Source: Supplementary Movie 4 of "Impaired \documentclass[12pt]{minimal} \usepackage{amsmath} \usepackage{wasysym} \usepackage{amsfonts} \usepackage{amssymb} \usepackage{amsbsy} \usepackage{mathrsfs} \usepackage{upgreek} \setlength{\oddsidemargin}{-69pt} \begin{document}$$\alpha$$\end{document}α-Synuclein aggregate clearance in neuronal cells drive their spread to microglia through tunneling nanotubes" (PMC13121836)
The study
The authors use human neuronal (SH-SY5Y) and microglial (HMC3) cell lines, and iPSC-derived cells, to compare how lysosomes and autophagy respond to fibrillar aggregates of alpha-synuclein, a protein linked to Parkinson's disease, and how aggregates pass between cells.

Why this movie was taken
It is the untreated control for HMC3 microglia in a lysosome motility assay; companion movies show SH-SY5Y cells and aggregate-treated cells. Live cells were labelled with Lysotracker Green (30 min at 37 °C), which marks acidic organelles, and imaged by spinning disk confocal microscopy with a 100x objective. Single panel, inverted grey: lysosomes are dark on a pale background. No aggregates were added. The red circles and line are not explained in the caption; they appear to be the track of one followed lysosome. The printed clock runs from 00:00:00 to 00:01:19 over 80 frames, about 1 s per frame, but the methods give 1.537 s per frame (about 2 min in total), so true timing is uncertain. No scale bar is visible.

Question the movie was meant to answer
How do individual lysosomes move, how far and how fast, in untreated microglial cells?

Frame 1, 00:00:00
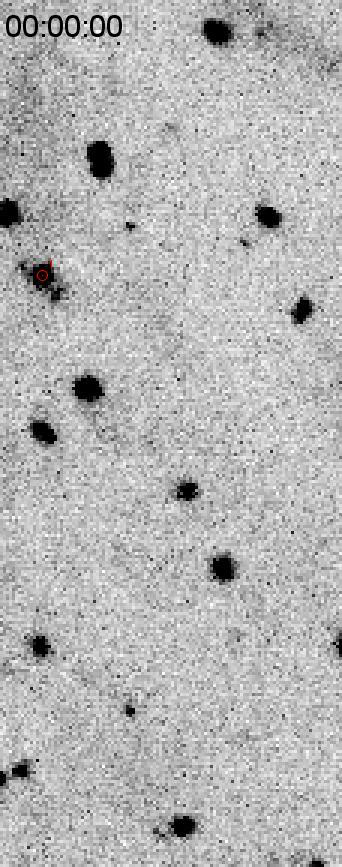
This is part of an HMC3 microglial cell, seen only through its acidic organelles. The proton pump V-ATPase acidifies lysosomes and late endosomes, and Lysotracker, a weak base, becomes protonated and trapped inside them, so a strong signal reports an acidic lumen rather than lysosomal identity or enzyme activity. In cells generally, kinesins carry lysosomes outward along microtubules and dynein carries them toward the cell centre, with pauses when motors compete, detach or give way to tethers on the ER or actin. This traffic brings lysosomes to autophagosomes and endosomes carrying material to be degraded. With no alpha-synuclein aggregates added, the movie records the baseline against which aggregate-loaded cells can be judged.

At the start, the cell holds roughly fifteen strongly acidic lysosomes, mostly compact and well separated, so the pool here is dispersed rather than packed into a cluster. A few much smaller, fainter spots are probably small endolysosomes or organelles partly out of focus. The elongated profiles could be two lysosomes touching or one deformed organelle. The followed lysosome sits against smaller acidic neighbours, possibly contacts, though resolution cannot prove docking. Neither nucleus nor cell edge is visible, so inward and outward travel cannot be assigned, and one frame says nothing yet about motion.

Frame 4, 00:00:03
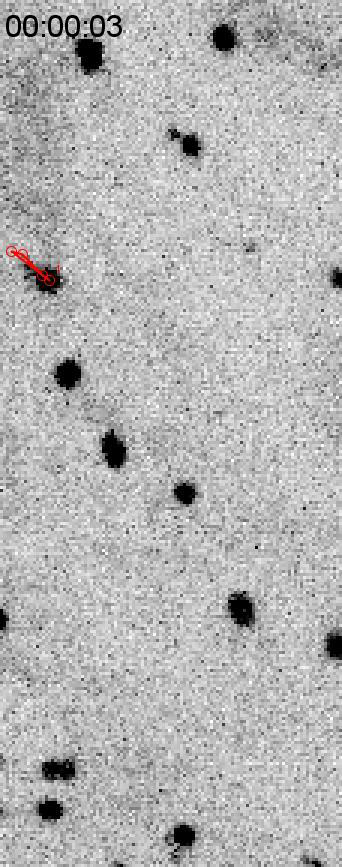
Individual microglial lysosomes move independently, some carried in fast runs while others barely shift. The followed lysosome takes one long step away from its start, a shorter one, then reverses and returns along nearly the same line to just beyond its origin. That retracing suggests opposing motors, probably kinesin and dynein, on one microtubule or a parallel bundle; it passes close to the field edge, so a swap with another lysosome cannot be excluded.

A lysosome in the upper part of the cell makes a directed run over all three steps, covering roughly one to two body widths per frame, too persistent for simple diffusion. Another passes beneath a slower neighbour in the opposite direction. One large lysosome advances, nearly stalls, then jumps on, while the midfield one only jitters, as expected if tethered or lacking engaged motors. Since neighbours go different ways, stage drift or whole-cell movement cannot explain this. The small spots beside the followed lysosome do not keep a fixed arrangement, so stable docking is unsupported.

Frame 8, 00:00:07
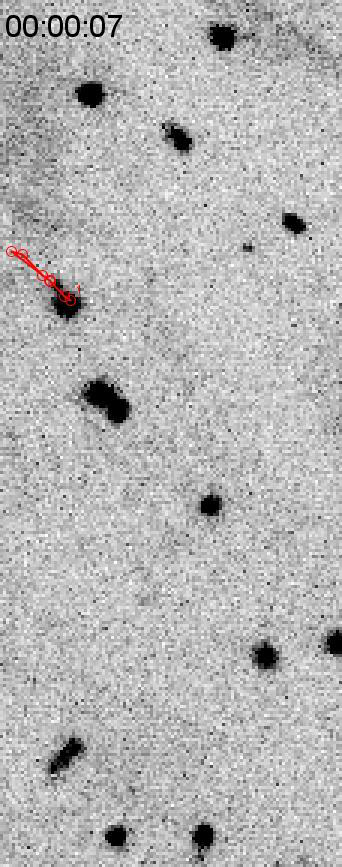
Microglial lysosomes keep alternating runs and pauses, and two now come together. In the middle of the cell, one advances in steps along a diagonal while another approaches from the opposite side, so they abut by 00:00:07. A waist remains between them, which fits contact or overlap within the optical section; fusion or content exchange is not shown. The approaching lysosome had just met a smaller one and separated again. Its elongated shape suggests it ran up to that neighbour and reversed, but the two could have passed each other, so its path is uncertain.

The followed lysosome pauses for about two frames, then resumes in the same direction on its existing line, probably re-engaging the same microtubule. A lysosome in the lower part of the cell runs, then nearly stops, and another near the top stays put. The elongated profile in the lower part briefly resolves into two spots before appearing joined again, favouring paired acidic organelles, though a thin connection could go undetected.

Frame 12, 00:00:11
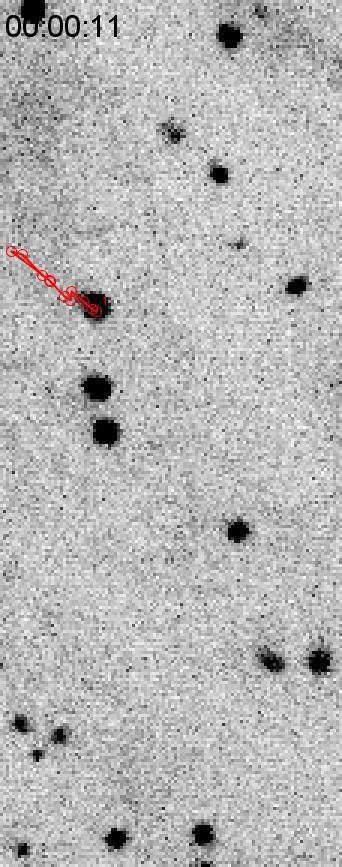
Contacts between these microglial lysosomes are proving brief. The midfield pair still abut at 00:00:08 but are clearly apart by 00:00:09 and stay so, two rounded organelles of similar signal. This rules out lasting full fusion, though a kiss-and-run exchange would leave no trace here. In the upper part of the cell, an elongated profile resolves into a strongly acidic lysosome that runs off for about two frames, then halts, and a fainter partner left near its starting point. That could be fission or two overlapping organelles parting. The lower pair also comes apart, and three spots lie there by 00:00:11, so one may have arrived or been hidden.

The midfield lysosome that had only jittered steps away in the last frame, so any tether or lack of engaged motors was temporary. Another near the right side sits still, jumps once, then stops. The followed lysosome slips back slightly before resuming its original direction in short steps, consistent with opposing motors changing dominance.

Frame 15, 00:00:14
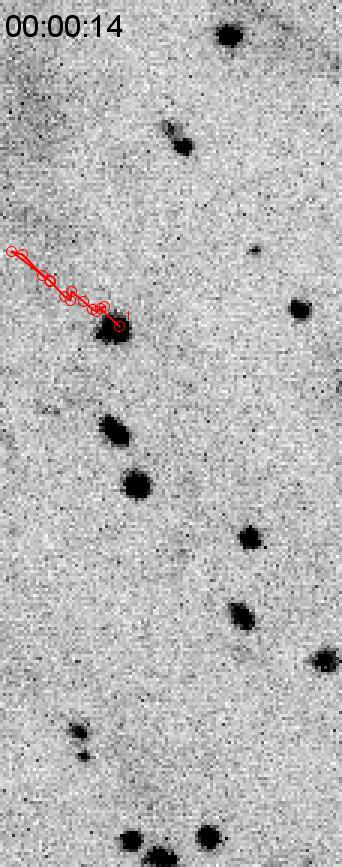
Lysosomes in this cell keep meeting, parting and meeting again, as expected when several share nearby microtubules. The midfield pair, separate at 00:00:11, nearly touches at 00:00:12 and 00:00:13. The rounder lysosome then jumps clear while its elongated partner moves little, so again there is no lasting fusion. Which one was originally uppermost is uncertain after their large rearrangement.

In the upper part of the cell, the strongly acidic lysosome that ran off and halted now reverses, slowly and then in one long step, and abuts the fainter spot near its starting point. Return along this line suggests a change in dominant motor on one microtubule or bundle; whether the two organelles were ever joined remains open.

The followed lysosome lingers almost in place for two frames, shifting sideways more than along its line, then steps forward by nearly a body width. A lobe appears on its side, either deformation or a small neighbour emerging from overlap. One member of the lower pair moves steadily away as the other stays, while the uppermost lysosome still barely shifts, so mobility remains individual to each organelle.

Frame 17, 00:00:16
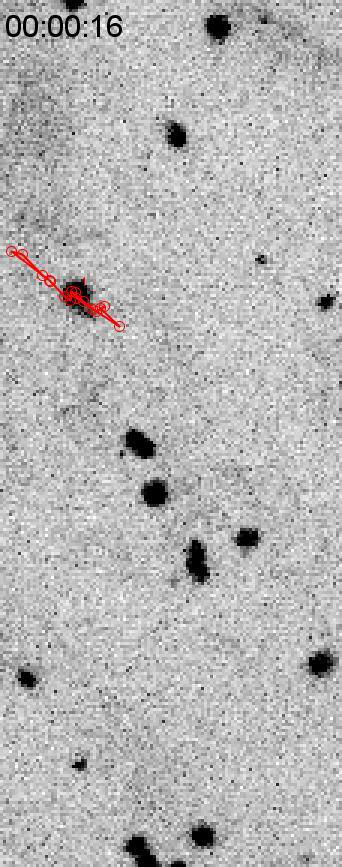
The microglial lysosomes go on switching between pauses and runs. The followed lysosome abruptly reverses, retraces its line in one long step by 00:00:15, then barely moves, which again fits opposing motors on one microtubule or bundle, with the second motor team disengaging or being held in check afterwards.

Below midfield, an elongated lysosome creeps at first, then covers about two body widths in one frame. It arrives longer, bent and turned, so motor pulling may be deforming its membrane, though motion during the exposure or an overlapping second organelle could look similar. In the midfield pair, the rounder lysosome advances first and its elongated partner follows a frame later, perhaps along a shared track.

The upper strongly acidic lysosome and its faint neighbour now form one compact profile for two frames. That could be fusion or simple overlap. One lower lysosome runs away from its smaller, nearly stationary neighbour. Another near the right side moves outward and shrinks, more likely leaving focus than losing acidity.

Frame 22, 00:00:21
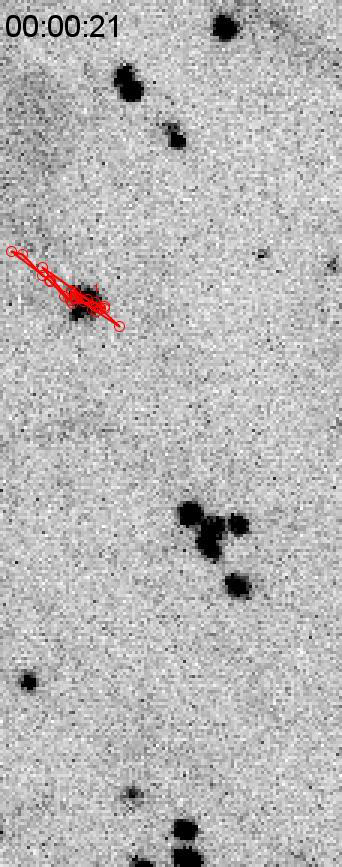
Several independently moving microglial lysosomes converge below midfield. The midfield pair and the bent lysosome draw close to a slower neighbour by 00:00:17, although large steps make individual identities uncertain. They then shuffle between contacts, and three abut by 00:00:21 with lobes still visible. A large lysosome from the right side creeps at first, then accelerates toward the group, stopping just short of contact. Probably their microtubules cross or converge here, making encounters likely; neither fusion nor a specific attraction is shown.

The upper compact profile resolves again into a strong and a faint lysosome, so overlap or brief contact is more likely than the lasting fusion considered earlier. Another lysosome enters at the top, slows, pauses, then becomes two-lobed, through contact, overlap or deformation.

The followed lysosome makes a forward step, pauses, reverses in a long run, then returns within one frame, still on its old line. A small lower organelle also runs and slips back, while others stay nearly fixed.

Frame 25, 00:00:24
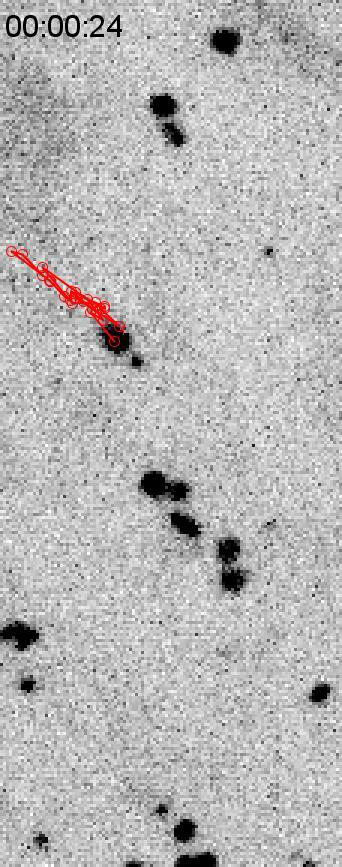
The microglial lysosome cluster below midfield tightens and then breaks up. Four lysosomes abut by 00:00:22 and rearrange at 00:00:23. One second later they have spread into a large and small pair, a separate elongated organelle and a rounded one that now meets the slower lysosome below. Five profiles remain distinguishable before and after, so lasting fusion is unlikely, though brief exchange could be missed. Departure in different directions suggests that each lysosome re-engaged its own motors, probably where microtubules cross.

The followed lysosome advances, slips back slightly, then steps beyond its previous furthest point. A small acidic organelle appears just ahead at 00:00:22 and moves forward with it in the last step; the two may share a track or a connection, or the small one may be the earlier side lobe separating.

Near the top, the two-lobed lysosome rounds up as it runs to the strong and faint pair, then stalls beside them. Another enters from the left and slows near a nearly stationary neighbour.

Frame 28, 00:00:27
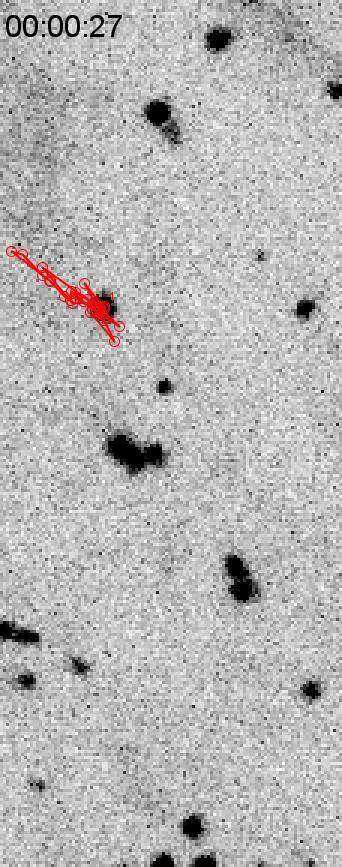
Microglial lysosomes now move as neighbours as well as singly. In the midfield, the elongated lysosome quickly rejoins the large and small pair. All three then advance the same way, packed by 00:00:27 but still lobed. A shared microtubule or bundle is most likely; temporary tethering is possible, and fusion is not shown. Below them, the slower lysosome steps away, then its neighbour stretches towards it and regains contact.

The followed lysosome reverses for two frames, slightly off its old line, then comes partway back. The small organelle ahead keeps moving onward, arguing against the lasting connection considered earlier, though they may still share a track.

At the left edge, an acidic cluster extends a narrow projection at 00:00:26, and one second later a small spot lies beyond it. That could be a membrane tubule being pulled off by motors, or a small organelle leaving. In the upper part of the cell, the large newcomer stays beside the pair it reached, and is now the strongest lysosome there. The pair's own strong member dims abruptly at 00:00:25, leaving a faint tapered profile in the same place that looks like a tail on the newcomer. A shift out of focus is the simplest explanation; a loss of acidity or a real tubule cannot be excluded.

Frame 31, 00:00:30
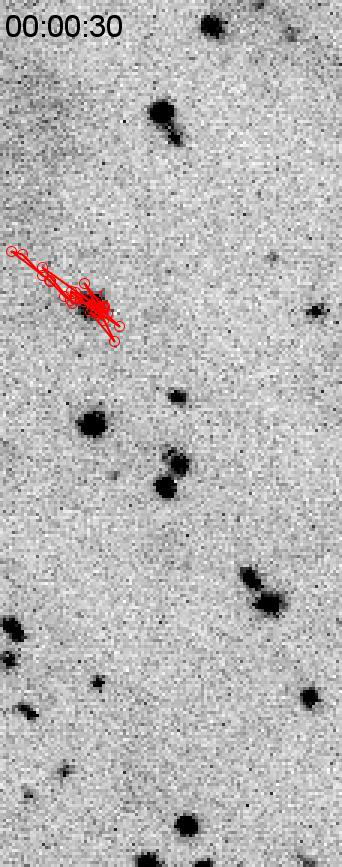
The microglial midfield trio breaks up as quickly as it formed. By 00:00:28 three rounded lysosomes are distinct, so their packed advance needed neither fusion nor lasting tethers. The largest then moves steadily away over the next two frames, while the other two first part slightly, then draw together again as a faint spot emerges beside one.

In the pair below, the leading lysosome steps off first. Its elongated neighbour stretches after it with a thin bridge at 00:00:28, then shortens and follows. Motor pulling plus a temporary membrane contact would explain this; following on one microtubule is also possible.

In the upper part of the cell, the faint tapered profile separates from the large lysosome at 00:00:28, then touches it again without leaving its own place. That favours the dimmed pair already lying there over a tubule. The followed lysosome mostly pauses, ending with a small backward step. The small organelle ahead slips back, then jumps forward independently. A lysosome near the right side dims and partly recovers within two frames, more likely from focus than from transient loss of acidity.

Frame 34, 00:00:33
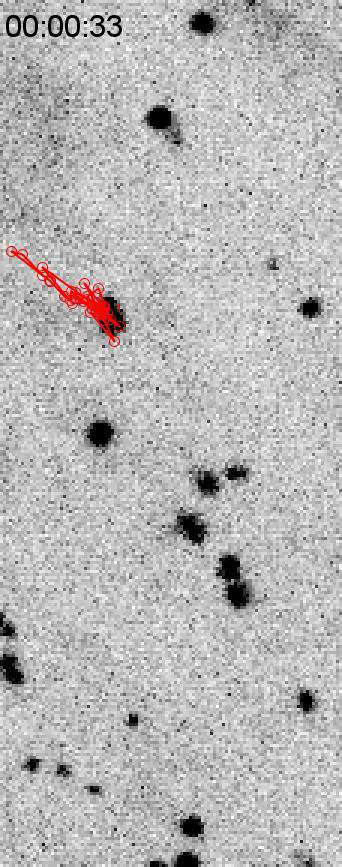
Two groups of microglial lysosomes that had separated now run back together. The pair that had left reverses toward the midfield by 00:00:31, while the two above advance to meet it and a smaller lysosome accelerates after them. At 00:00:32 two of these five occupy one large profile, but five are distinguishable again a second later, so overlap or brief contact explains it better than lasting fusion. The rearrangement leaves individual identities uncertain. Opposing approaches to the same region again suggest shared or crossing microtubules, with motor switching bringing lysosomes back.

The largest lysosome stops moving away and from 00:00:32 creeps slightly back. The followed lysosome drifts backward and slightly off its line for two frames, then makes one long forward step, probably as motors re-engage. In the lower part of the cell, one small acidic organelle pauses then runs, and another appears to pass a nearly stationary neighbour. The right-side lysosome that had dimmed becomes compact and strong again, supporting a change of focus over lost acidity.

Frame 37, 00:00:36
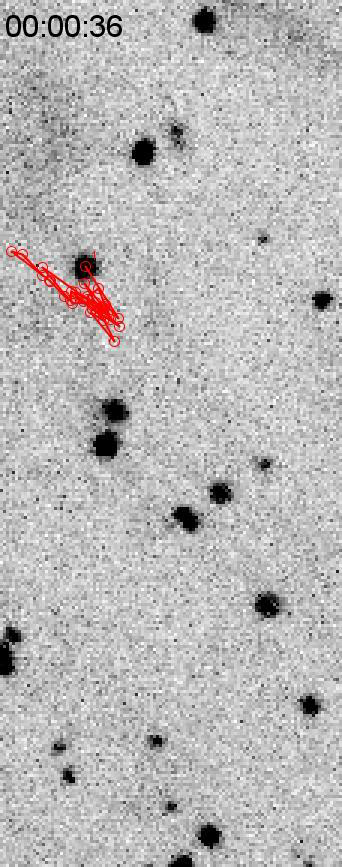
The microglial lysosomes that had converged now disperse again, so this region of shared or crossing tracks remains a place of passage. One lysosome leaves the group and in two long steps reaches the largest one, abutting it by 00:00:35; they stay paired but distinct, so fusion is not shown. The lower pair holds almost still until 00:00:35, then splits in opposite directions within one frame: the elongated partner runs back toward the midfield while the rounder one moves off. Probably each re-engaged different motors, and any tether was weak.

The followed lysosome slips back, steps forward, then makes a long reversal steeper than its old line and clearly to one side of it. It may have switched microtubules, or its track may have bent; a swap with its former side lobe is also possible.

The upper lysosome runs away while its faint neighbour stays put, further evidence that they are separate organelles. In the lower part of the cell, one small acidic organelle runs fast, then slows, as two others nearly meet and part.

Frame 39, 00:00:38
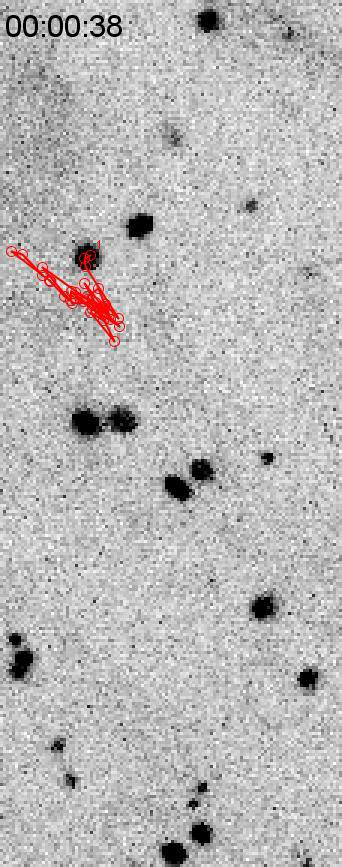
Microglial lysosomes show a new kind of paired movement here: the two midfield partners pivot around each other instead of parting. The larger swings through about 70 degrees over two frames while the other shifts little, and they stay within about one and a half body widths centre to centre. A temporary membrane tether could hold them while motors pull one sideways, though travel along separate nearby tracks is equally possible; they remain two organelles.

Below them, the rounded and elongated lysosomes advance slowly, then faster, in broadly the same direction and close the gap, probably on neighbouring microtubules. The upper lysosome runs steadily for both frames toward the followed one, over a body width per frame, while its faint former neighbour stays behind. The followed lysosome nearly stops after its long reversal.

A lower right lysosome steps one way, then makes a longer reversal, while its nearest neighbour barely moves. Another near the right side fades almost completely as it moves, more likely leaving focus than losing acidity.

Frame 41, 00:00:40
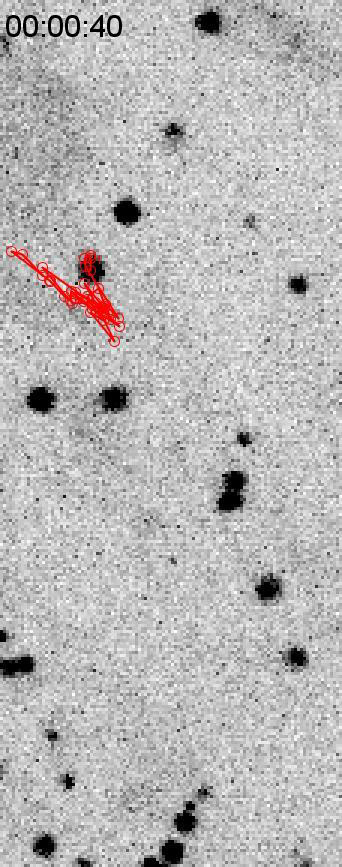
Microglial lysosomes that had been moving as pairs now behave in two ways. The midfield partners separate by 00:00:39 as the larger runs off and the other steps the opposite way, which weakens the tether suggested for their pivoting. A second later the smaller one reverses in a long run after its former partner, probably because the dominant motor changed. In the pair below, the rounded lysosome leads while the elongated one stretches and lags, then covers the gap in one frame and abuts it, rounding up as it arrives. Motor pulling would explain the stretching, though motion during exposure could contribute.

In the lower part of the cell, two large and two small acidic organelles, joined by one entering from below, line up in a row by 00:00:39, probably along one microtubule or bundle.

The upper lysosome slows to short steps beside the followed one, which pauses, then slips back slightly. Near the right side, a faded lysosome probably regains strong signal, again favouring focus over lost acidity.

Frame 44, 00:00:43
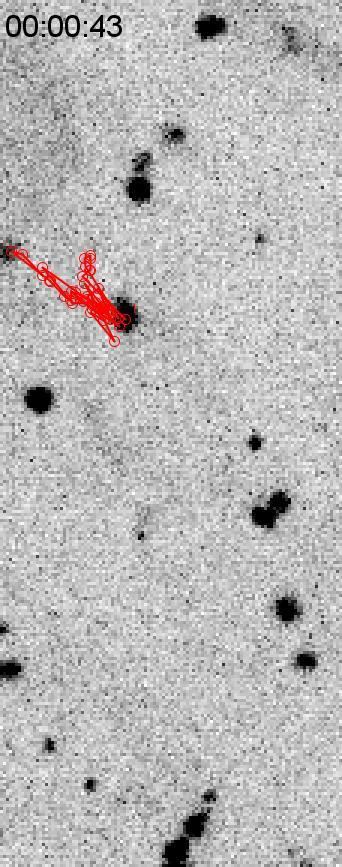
Microglial lysosomes appear to be sharing the same tracks. One of the two below the followed lysosome runs for three frames at two or more body widths each, stretching at 00:00:41, probably from motor pull or motion blur. It passes the followed lysosome and reaches the field edge along the followed one's old line. The steps are long, so its identity is not certain, but use of one line by two organelles favours a common microtubule or bundle. The followed lysosome then leaves its side branch and returns to that line in one long step, consistent with crossing tracks.

A faint acidic organelle enters near the upper lysosome and slows as it approaches. The upper lysosome shuffles back and forth, and the two abut by 00:00:43.

Below midfield, the rounded and elongated lysosomes that had met at 00:00:40 pivot and move together without parting, which fits a tether or neighbouring tracks. In the lower part of the cell, the row stays aligned, and one lysosome leaves at the left edge. The right-side lysosome that had regained signal vanishes within one frame, probably by leaving focus or the field.

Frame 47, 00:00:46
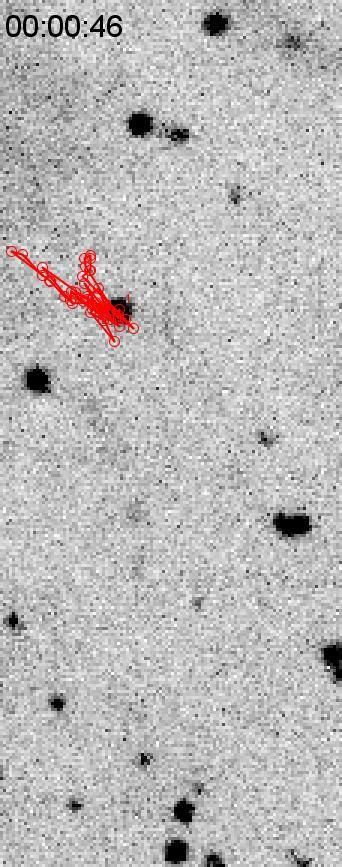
Microglial lysosomes keep forming partnerships that differ in how long they last. The upper lysosome and the faint organelle that had just reached it both reverse by 00:00:44. The faint one then runs on alone, stretched along its path, and has left the field by 00:00:46. The strong one pauses, then steps beside its older faint neighbour. Any link was therefore weak, and the stretching could be motor pull or motion during the exposure.

The midfield pair behaves differently: it creeps along in a fixed arrangement until 00:00:45, then swings round in one frame while still notched. Staying together through another turn favours a tether or tight contact over separate tracks, without showing fusion.

Toward the right side, a large lysosome runs to a slower neighbour. By 00:00:45 both abut at the field edge, where they stall. The followed lysosome steps onward, reverses, then nearly stops. In the lower row, the two large lysosomes separate by 00:00:44 and barely move, so alignment there did not mean a lasting connection.

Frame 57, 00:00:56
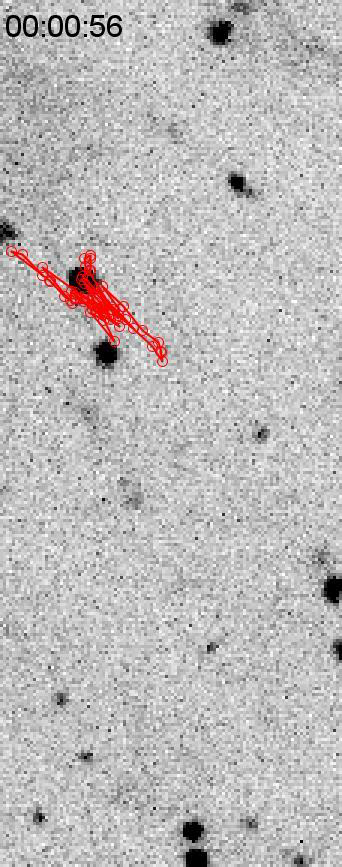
The rounded and elongated pair splits by 00:00:47, ending the longest association seen among the larger lysosomes; even contact that survived turns was reversible. The partners head opposite ways. The one apparently released toward the followed lysosome leaves in a long step, pauses at 00:00:49, runs again until 00:00:51, then slows as it passes close by without merging.

The followed lysosome first reverses by about one body width at 00:00:47, then advances along its old line beyond its previous furthest point by 00:00:51. It creeps and turns slightly, slips back by 00:00:54, then retreats a further three to four body widths by 00:00:56. Motor engagement followed by a change of dominant motor fits, with the reversal rejoining the old line near its side branch. Having another lysosome alongside means a tracking swap is possible.

The upper lysosome shifts back, then runs, stretched at 00:00:49, and leaves the field; its faint neighbour stays put. Nearby, a small acidic organelle reaches a fainter one and stays against it to 00:00:56, perhaps tethered. The two large lower lysosomes abut by 00:00:51, then show a gap at 00:00:56, again without lasting fusion.

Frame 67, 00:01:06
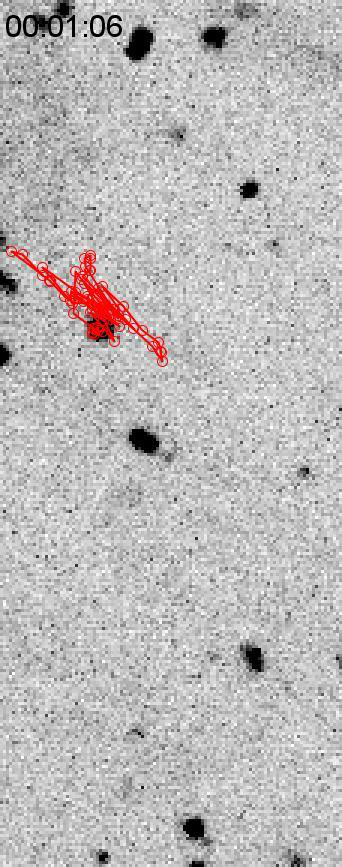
Microglial lysosomes again meet and part without lasting fusion, this time at the track being followed. The followed lysosome turns back toward its neighbour by 00:00:58, abuts it at 00:00:59 and shares one compact profile with it at 00:01:00 and 00:01:01; two are distinct again by 00:01:02. One then runs to the field edge by 00:01:05, roughly along the old line, while the one carrying the track barely moves. Probably only the departing organelle engaged its motors strongly. The departing one leaves on the side from which the followed lysosome had arrived. The track may therefore have passed to the neighbour here, and the two are too alike in size and signal to decide.

A large lysosome, probably the one at the right edge earlier, travels inward for most of the interval, turning sharply toward the followed one after 00:01:03, perhaps by switching microtubules. Another behind it creeps in much more slowly and ends elongated, so speeds differ between neighbours.

Near the top, a newly arrived lysosome shifts slowly and is two-lobed by 00:01:04, through contact or overlap, while its neighbour stays nearly fixed. The small upper pair comes apart by 00:01:02, so any tether was temporary.

